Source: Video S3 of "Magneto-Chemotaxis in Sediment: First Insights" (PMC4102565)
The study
The authors use lake sediment microcosms and microscopy to study how wild magnetotactic bacteria, which carry chains of magnetic crystals, use magnetic fields and chemical cues to navigate in sediment.

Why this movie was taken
To observe wild-type Candidatus Magnetobacterium bavaricum (large rods, about 10 µm long) from Lake Chiemsee, Germany, in a hanging drop prepared with extra sediment. Single-panel, unstained transmitted-light view; no fluorescent markers. Sediment particles and clusters share the field with the cells; magnetotactic cocci (about 1 µm) occur in the same sediment, but the caption does not mention them here. Helmholtz coils set the field: pointing left until about 9 s of video time, then zero, except for a brief interruption of the zero field at about 49–56 s. Red text and a dial give field settings; the text reads 0 V in both the first and last frames, so it may not track the field described in the caption. Red scale bar, length not stated. No clock is printed; frame interval not stated.

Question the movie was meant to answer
How do the cells swim among sediment particles with and without an aligning magnetic field?

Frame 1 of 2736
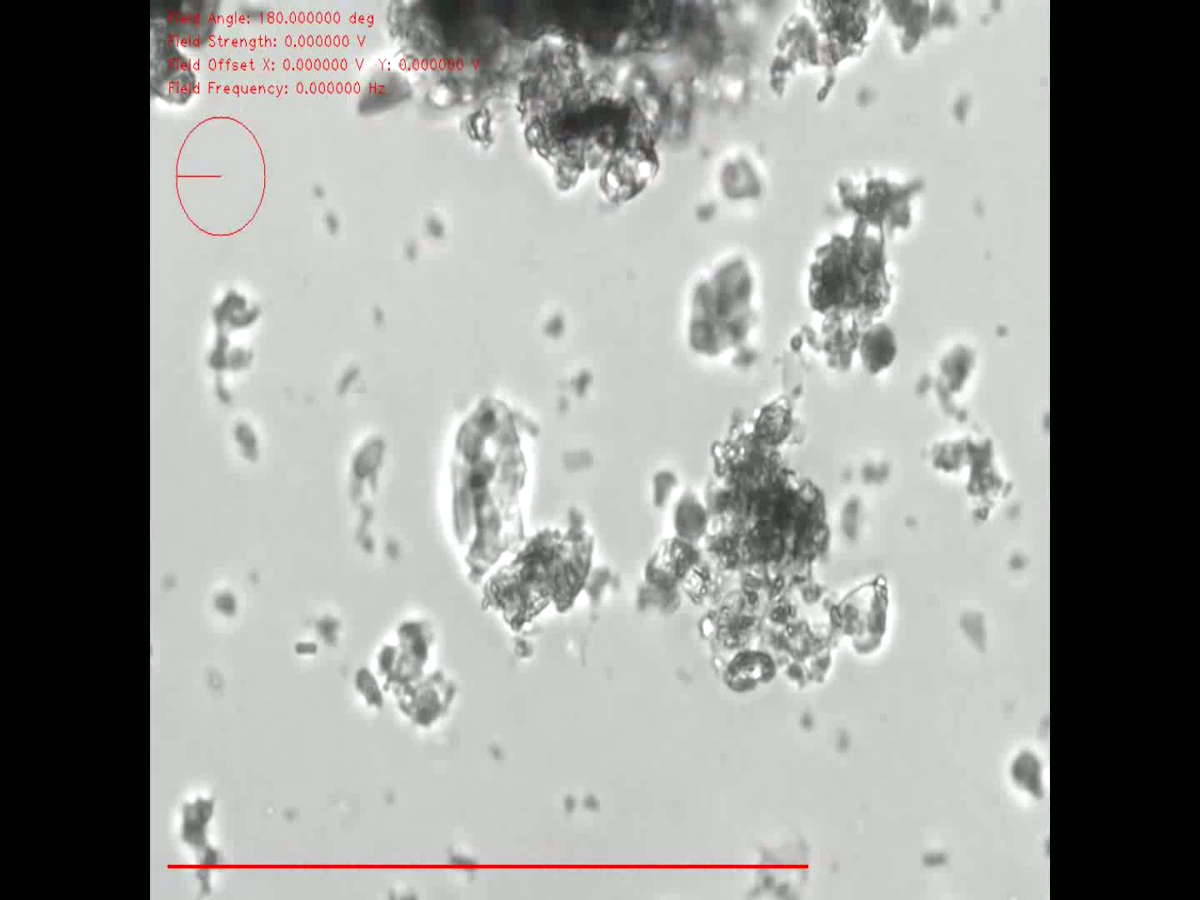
The system is a wild magnetotactic bacterium, *Candidatus* Magnetobacterium bavaricum, swimming in pore water among pieces of its own lake sediment. From other work, each large rod carries hundreds of bullet-shaped magnetite crystals bundled into strands along its long axis, giving it a strong magnetic moment, and is propelled by a polar tuft of flagella. The field does not pull the cell along; it exerts a torque that turns the body like a compass needle while the flagella supply thrust. In sediment, the Earth's inclined field reduces the search for the favoured low-oxygen zone to roughly one dimension, with chemical sensing probably setting the direction of travel.

The experiment asks how these cells get past obstacles when aligned, and what heading they keep once the field is removed.

The aligning field should now be on, as the dial's leftward pointer agrees with the caption despite the 0 V readout. A few short, straight-sided rods lie nearly parallel to that axis in open water between the mineral and organic aggregates, so they are candidate aligned cells. Shape alone cannot separate them from debris, and one still frame shows neither swimming nor polarity. The aggregates leave wide channels, far looser than intact sediment.

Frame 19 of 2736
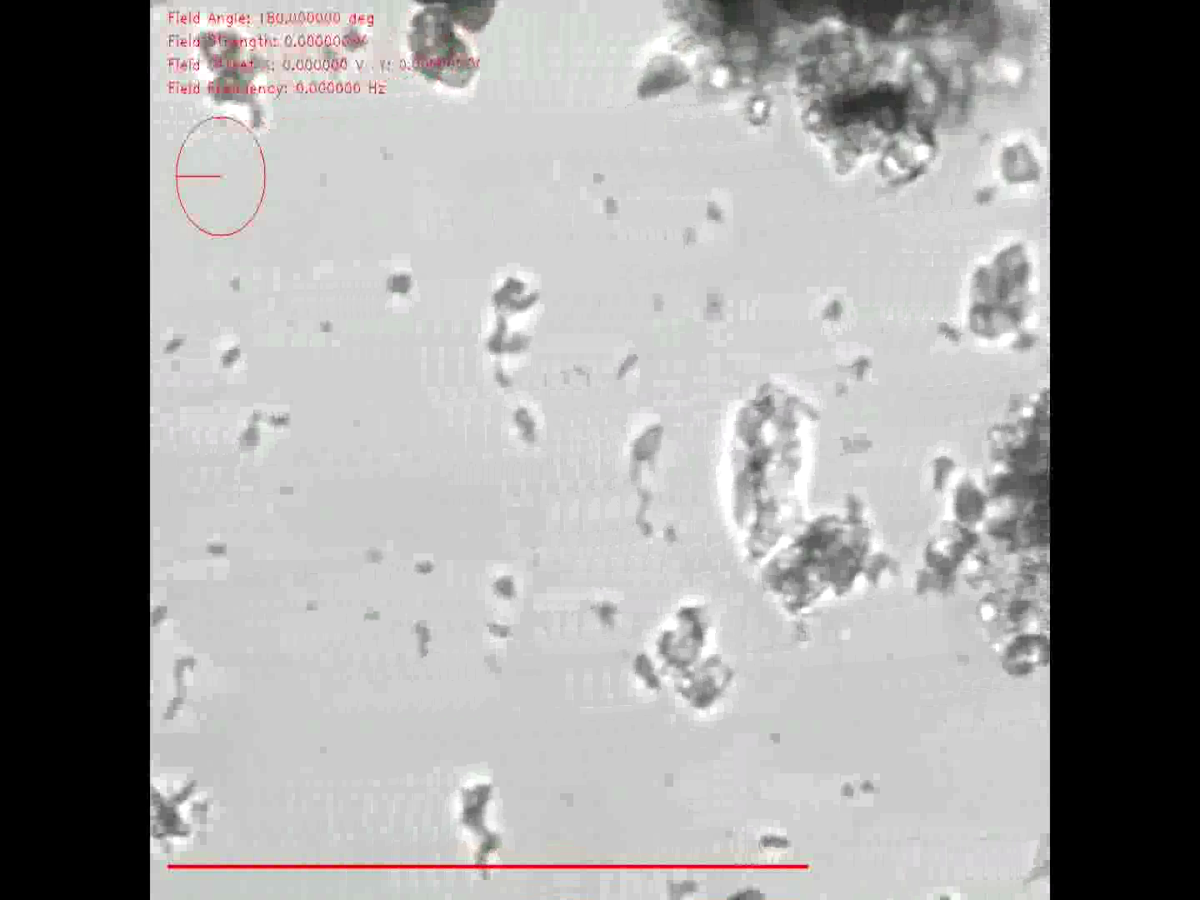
Magnetically guided swimming is now visible. One short, straight-sided rod, among the candidates in the opening view, travels three to four of its own lengths past a fixed sediment cluster in the direction of the caption's field, staying nearly parallel to it. A second rod emerges from behind a mottled grain on the same side and separates from it. It probably passed over, under or along the grain, though this focal plane cannot show which.

A third rod, in open water, first moves about two and a half lengths against the field direction, tilted off the axis, and has started back by the end. So the field favours an axis without fully fixing the direction of travel. In other hanging-drop work, free *M. bavaricum* swim consistently north-seeking, and short backward runs at the drop's edge were read as touch responses (PMC8870540). What triggered this one is not visible.

Drift would carry neighbouring grains too, but these keep their mutual spacing; the whole scene's shift is a stage move, so motion must be judged against sediment. Probably flagellar thrust drives the rods while magnetic torque steadies their heading.

Not every candidate is a swimmer: a faint rod beside the large elongate particle stayed fixed relative to it, so it is debris or a stationary cell.

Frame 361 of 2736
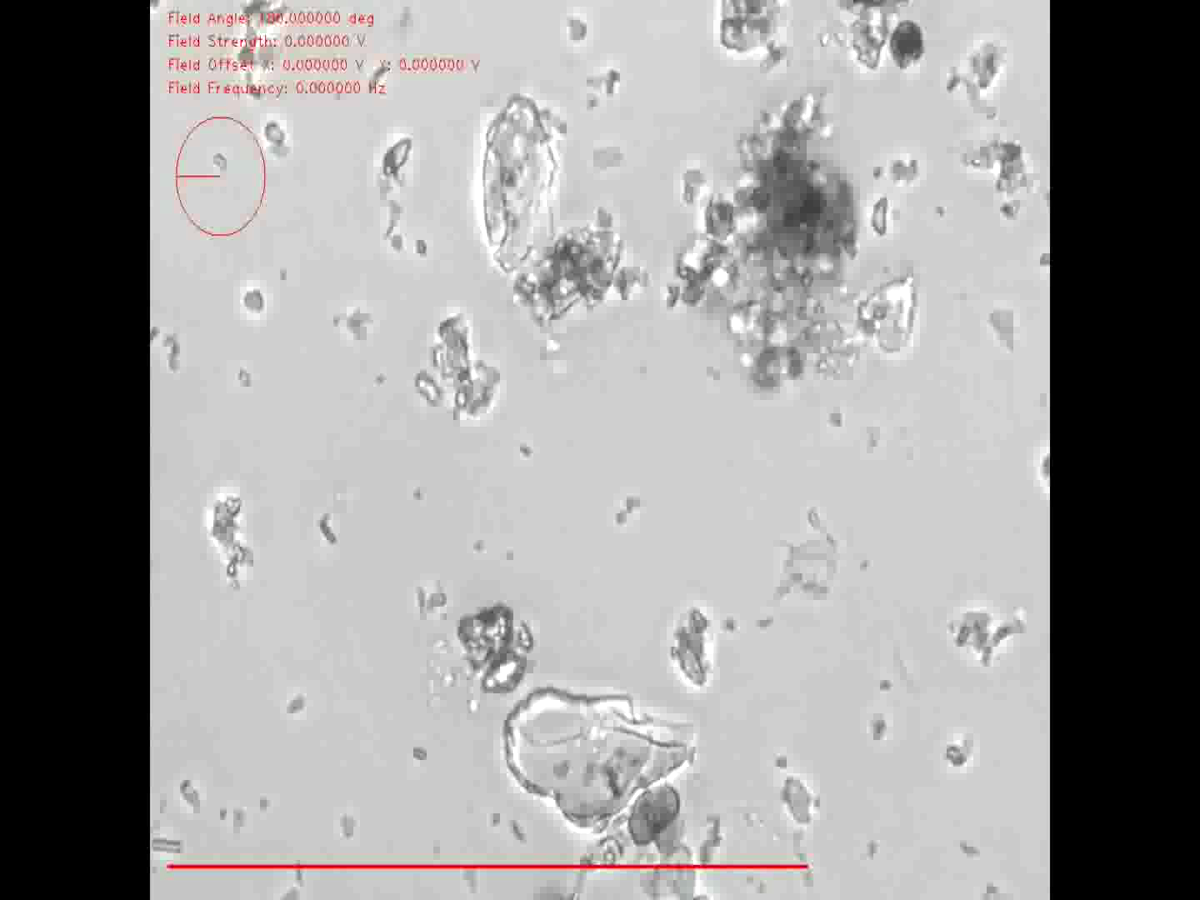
The rods swim back and forth along the field axis while it holds, and then lose it. Early in the interval, one rod crosses open water for more than ten body lengths in the field direction. Another repeatedly backs away from a small grain by up to about three lengths and returns, without turning its body round. A second rod swims up to a bent, rod-like body, backs off about three lengths and approaches again. Magnetic torque keeps their bodies close to one axis, while flagellar reversal probably sets the direction along it. Other work reads such backing as a response to touch (PMC8870540).

From about frame 230, near 9 s at an assumed 25 frames per second, this order fails, matching the caption's switch to zero field. A rod beside the large elongate particle swings from parallel to steep within about half a second. The second rod, again at the bent body, turns steep, drifts out of focus and leaves almost perpendicular to the old axis for about twelve lengths, its body along its path. Without restoring torque, a turn made at an obstacle persists.

The dial and voltage text register none of this. The faint rod beside the elongate particle keeps its place and angle, strengthening the case for debris or a stuck cell. The final displacement of the whole scene is another stage move.

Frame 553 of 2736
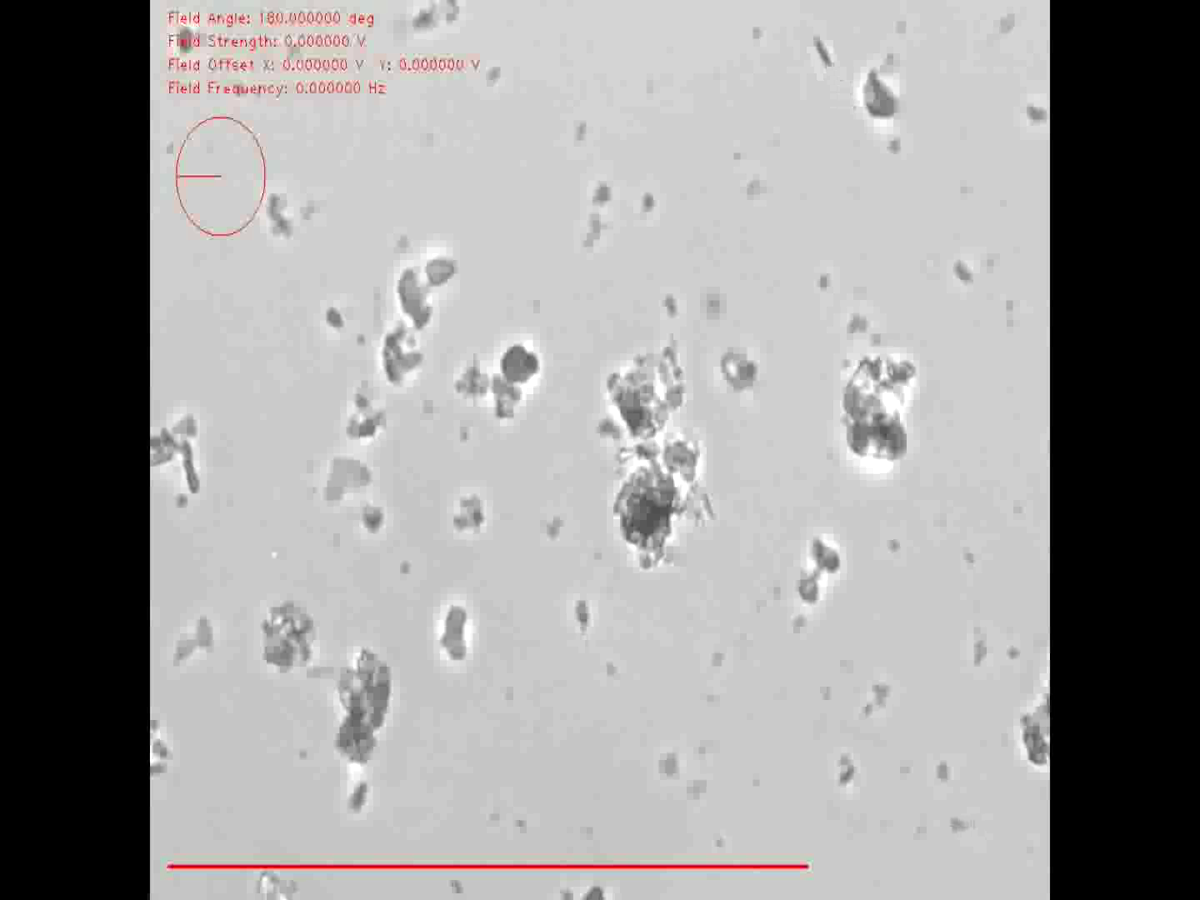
A rod keeps swimming but no longer holds the old field heading, supporting loss of magnetic guidance. The stage moves to new sediment early in the interval. There, a rod that probably approached a compact aggregate lingers at its edge and turns from upright to oblique. It then leaves in a curve, first to one side and then steeply away across the former field axis. Neighbouring grains stay fixed throughout its departure, so drift cannot explain this path.

The rod covers more ground in each successive step, ending at roughly six body lengths, with its long axis following its path. That points to flagellar thrust. The slow start could reflect contact drag or reorientation at the grain. Without magnetic torque, surface contact and swimming irregularities probably set the new heading, though a chemical response is possible. Whether the cell reversed its flagellar motors or simply pivoted cannot be told, because its poles look alike.

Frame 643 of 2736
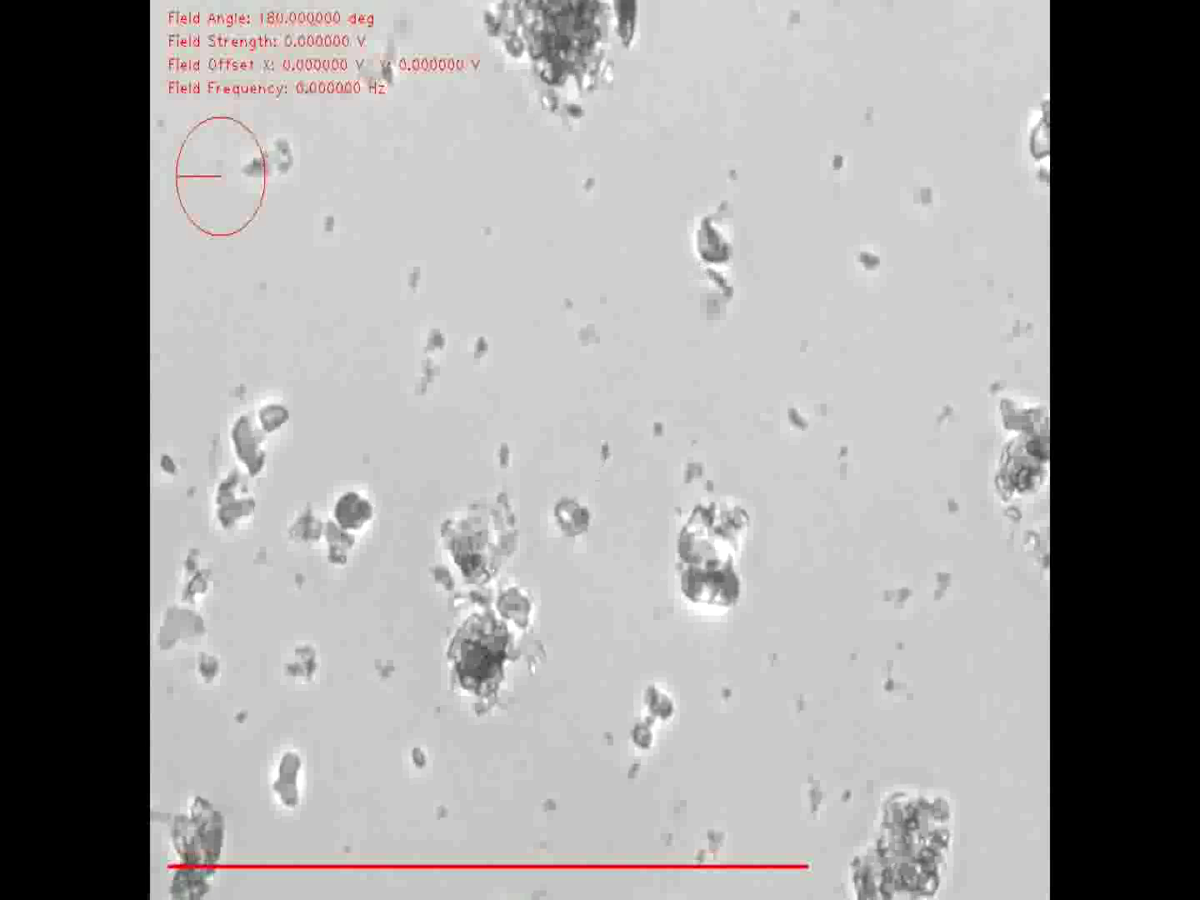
A rod now swims partly against the former field direction, which a north-seeking cell held by that field would not be expected to do. The rod beside the grain first moves away toward a large aggregate, then disappears from open water. A similar rod later emerges near the aggregate's edge and follows an oblique return path, its long axis close to its direction of travel, skimming past that same grain. It covers about six body lengths over the last two steps at a fairly steady pace while the sediment stays fixed, so flagellar thrust rather than drift must drive it.

If this is the same cell, the aggregate probably turned it back, through surface contact, a flagellar reversal or a chemical response; with the cell out of sight, identity and mechanism remain open.

A smaller oblong body also travels steadily across the old field axis past a hollow grain. It is probably another swimming bacterium, or a rod tilted out of the focal plane.

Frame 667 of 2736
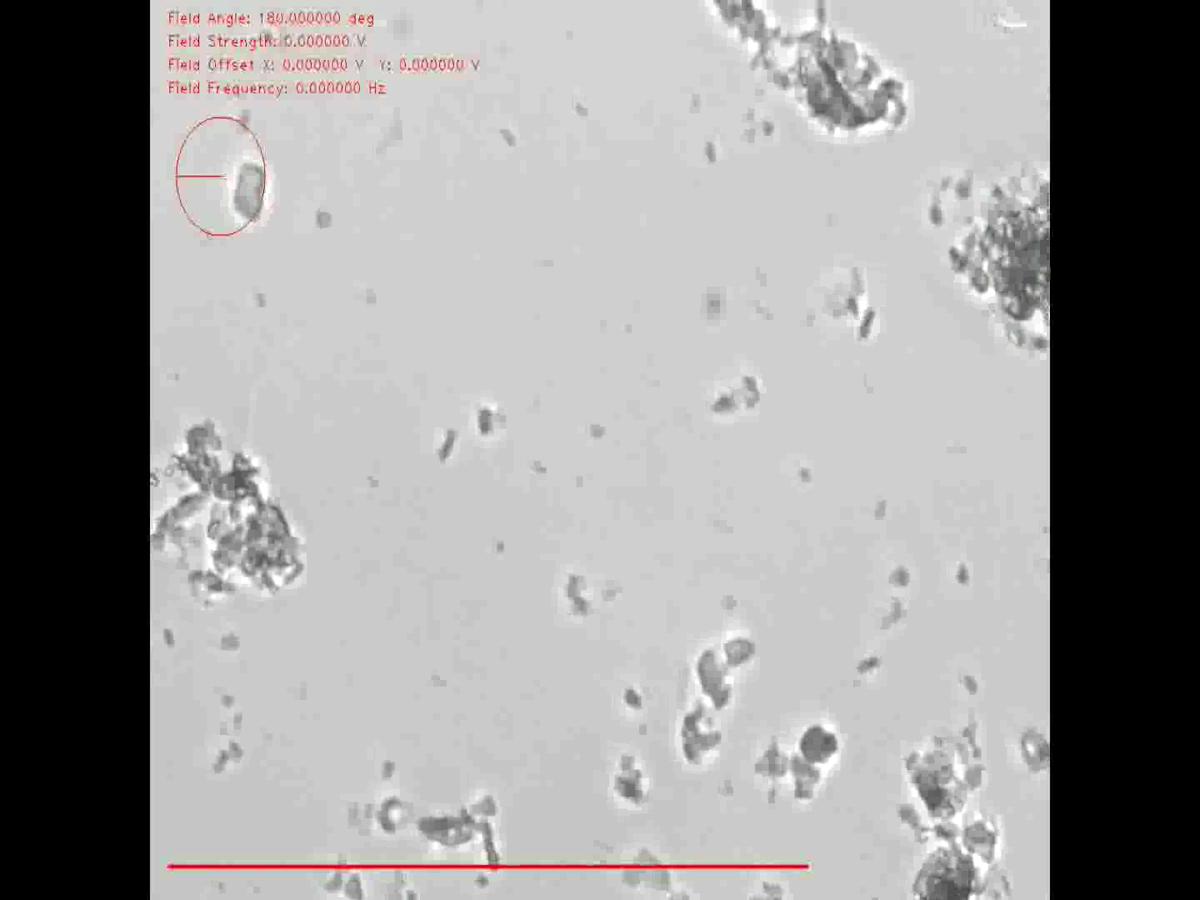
A magnetotactic rod keeps swimming without magnetic guidance, now almost perpendicular to the former field axis. After another stage move, it appears in open water between two large aggregates, travels about four to five body lengths toward a faint flake, and slides past the flake's edge. Its long axis follows its path while nearby grains keep their spacing, so flagellar thrust again explains the motion better than drift.

The cell neither stops nor turns back, and its pace stays even before and during the pass, so any drag against the flake is too small to see. A glancing contact therefore need not trigger reversal, unlike the backing seen at other grains while the field was on.

A second rod stays beside a small grain but swings from oblique to steeper. It may be loosely attached or swimming slowly; no field holds it aligned. The rod that had skimmed its grain has left that spot, and its identity is lost during the stage move.

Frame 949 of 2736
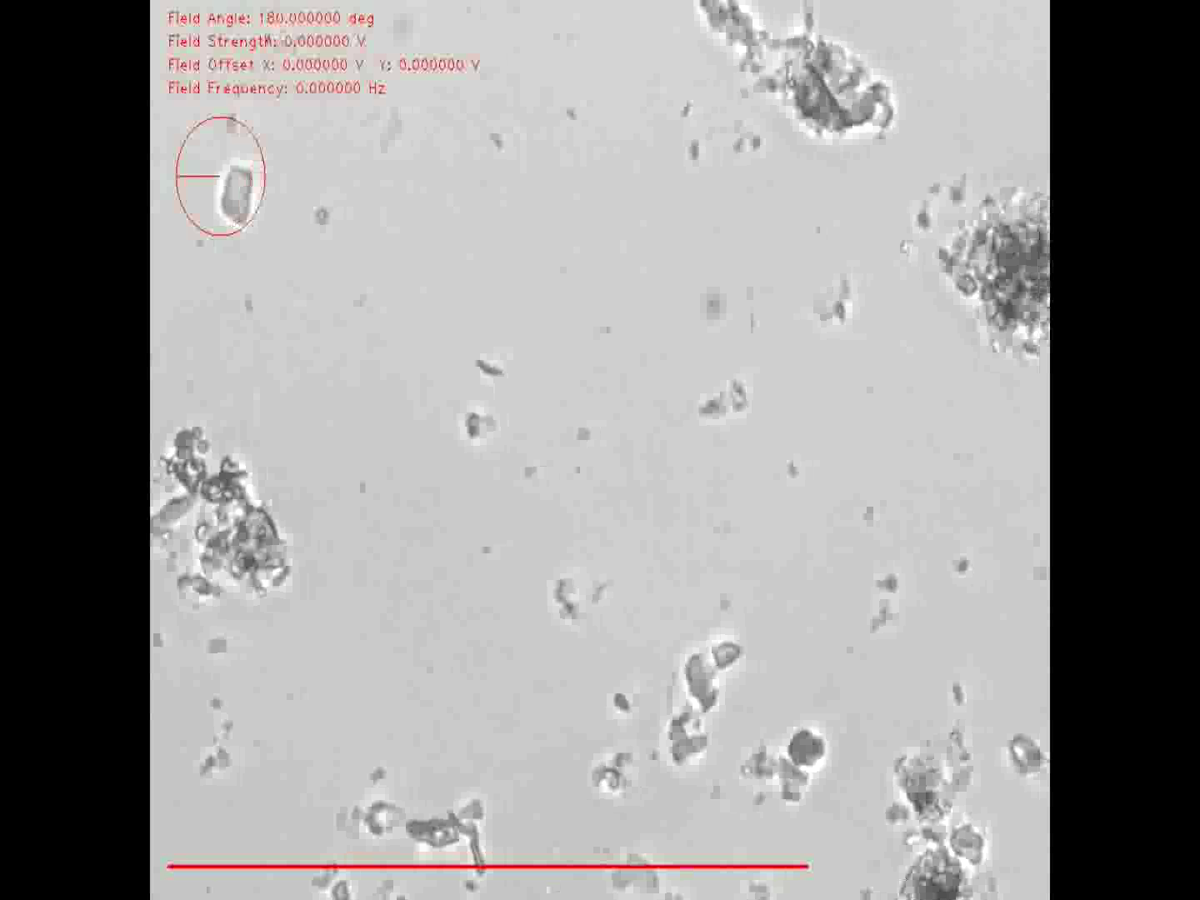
Freed from magnetic guidance, rods now run, back off from grains and leave on new headings. The rod that slid past the flake swims on to a small grain, reverses along its own track, turns across the old field axis, then runs steeply away for about ten body lengths until it meets a larger grain and backs off again. A second rod enters between the aggregates, runs steeply to the faint flake, pivots there, moves aside and resumes a run of similar length. The two meet and overlap, and then pivot in place. Each reversal comes beside sediment or another cell, which favours a touch response, though a chemical cue or chance remains possible. Because no field holds the axis, each retreat can end in a new heading rather than a return along the old line.

The rod beside the small grain behaves differently: it circles. It passes below the grain, around its far side and then above it, covering about two-thirds of a loop with a radius of roughly two body lengths. Its body mostly lies along the curve, so it is swimming, but slowly, at under one length per second at an assumed 25 frames per second, while the runners cover several. In other flagellated bacteria, drag between the rotating flagella and body bends paths near a surface; that, uneven thrust or flow around the grain could explain the loop.

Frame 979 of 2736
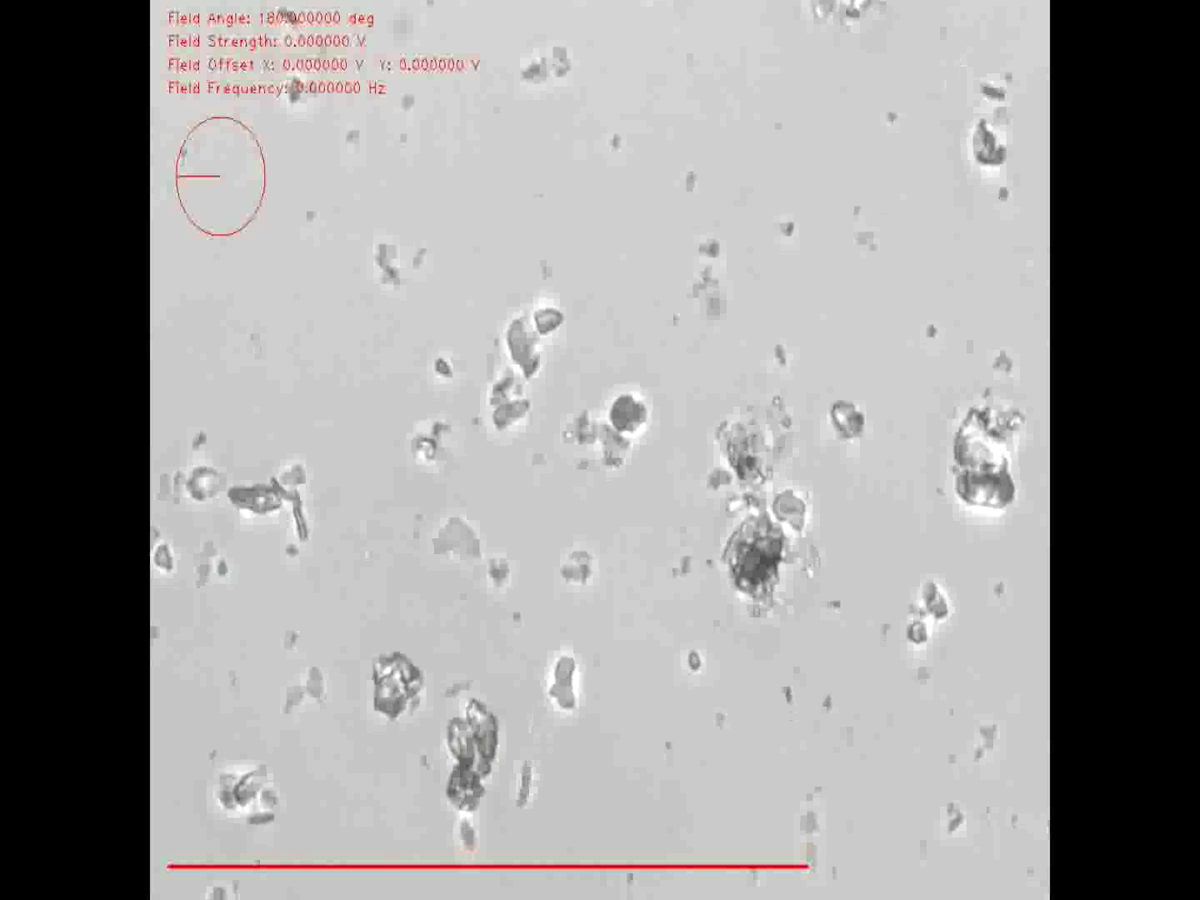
Swimming without magnetic guidance continues in at least two styles: slow looping and faster, straighter travel. Measured against its grain, the rod seen circling earlier continues the same way, but adds only about one body length and edges outward. Its loop is opening, so it is probably not tethered.

As the stage moves to new sediment, a second rod curves round a dark grain, from beside it to above it, through roughly a sixth of a circle. Its body turns from steep to nearly parallel to the old field axis. It bends in the opposite sense to the first rod. Drag against one shared surface would tend to bend similar cells the same way, so this weakens that simple explanation; different surfaces, opposite flagellar rotation or contact with each grain could account for it.

A longer rod appears beside a pale particle and leaves steeply, about one body length per sampled step, body along its path, probably driven by flagella across the old field axis.

